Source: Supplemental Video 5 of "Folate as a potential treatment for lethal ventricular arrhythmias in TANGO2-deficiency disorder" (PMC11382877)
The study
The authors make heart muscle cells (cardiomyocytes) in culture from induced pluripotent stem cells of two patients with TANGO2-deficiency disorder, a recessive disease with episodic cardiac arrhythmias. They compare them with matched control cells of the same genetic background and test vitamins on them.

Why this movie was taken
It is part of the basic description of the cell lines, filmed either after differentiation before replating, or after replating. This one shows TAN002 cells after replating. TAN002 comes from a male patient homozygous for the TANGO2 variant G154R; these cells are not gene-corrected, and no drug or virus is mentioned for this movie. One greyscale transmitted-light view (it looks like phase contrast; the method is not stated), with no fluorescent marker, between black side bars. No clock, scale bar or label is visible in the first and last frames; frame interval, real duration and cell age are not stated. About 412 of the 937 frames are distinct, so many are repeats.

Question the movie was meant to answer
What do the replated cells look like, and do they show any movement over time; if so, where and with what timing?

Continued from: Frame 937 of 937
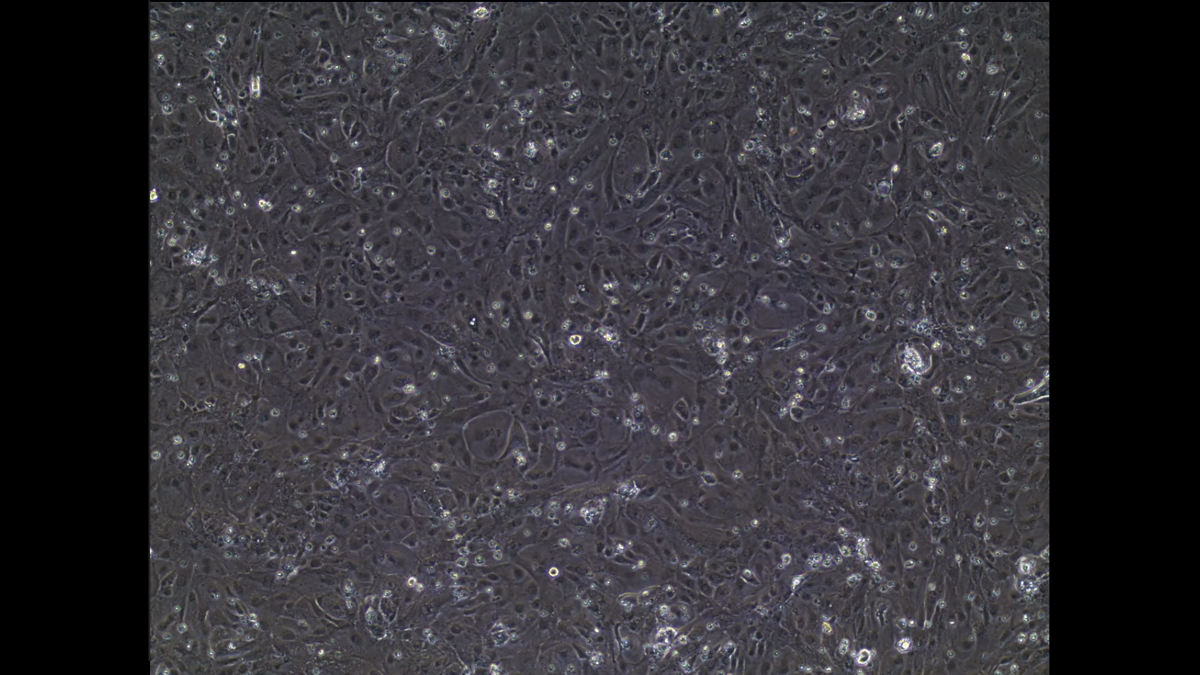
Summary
In a working cardiomyocyte sheet, depolarisation admits calcium, calcium lets myosin pull on actin, and gap junctions spread the beat to neighbours. The patient's replated G154R cells start (frame 1) as a nearly confluent sheet of broad polygonal and elongated cells. Most rounded bodies on it stay attached and trace each pull; a few drift slowly.

The sheet beats six times, with onsets near frames 47, 197, 345, 495, 643 and 793. In each beat cells across the field shift together within about one to two distinct images, by about a tenth of a nuclear width in the fastest places, hold briefly, then relax in a fast and a slow stage over about 70 to 80 frames. The cells return to the same places, so contacts and adhesion survive and no contracture builds. Between beats most of the sheet is still, but three small places also move on their own. Real time is unknown, and calcium and voltage are not shown.

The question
The movie answers it. The cells look like a nearly confluent, mixed-shape sheet carrying many rounded bodies and clumps. They do move: the whole field contracts in unison, in a repeatable pattern, every 148 to 150 frames. The movement is easily taken for a sharpening of the image, and the broad polygonal cell and the large clump hardly show it. It is not video refresh: neighbouring regions shift in different directions, and the spacing differs in other replated cultures, about 190 to 200 frames in the gene-corrected TAN002 cells and less regular in the other patient's cells. One edge of the field seems to move first, but the same edge leads in those recordings, so camera read-out is as likely as a conduction wave. The beating is regular over six beats, which is too few to exclude arrhythmia. The longer spacing in corrected cells cannot be read as an effect of G154R from one recording each, without real time.

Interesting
1. Three small places move between beats: a spot in the string of bodies below the large clump (near frames 31, 145, 311, 751 and 895), a small patch above it that shifts shortly before nearly every beat, and a small group far from the clump (about frames 121 to 147). They may be weakly coupled cells, cells releasing calcium spontaneously, or cells dragged by a hidden neighbour. Their occurrence is fairly sure, the cause a guess. Fast calcium imaging with a gap-junction stain, in patient and corrected cells, would test this.

2. Relaxation has two stages with different directions of movement. Some regions may let go early and be stretched by slower ones; passive recoil is the alternative. Fast and slow relaxation has been described in other iPSC-cardiomyocyte sheets (PMC7511828). The two stages are sure, the mechanism unknown. Calcium imaging together with blocking the sodium-calcium exchanger would test it.

3. The broad polygonal cell below the centre barely moves in any beat (frames 47, 643). It seems to hold two pale nuclei and a row of dark granules. It could be an enlarged stromal-like or senescent cell, or a cardiomyocyte held by balanced pulls. Its stillness is clear, its nuclear number moderately sure, its identity unknown. DNA and cardiac troponin staining, plus a senescence assay, would test this.

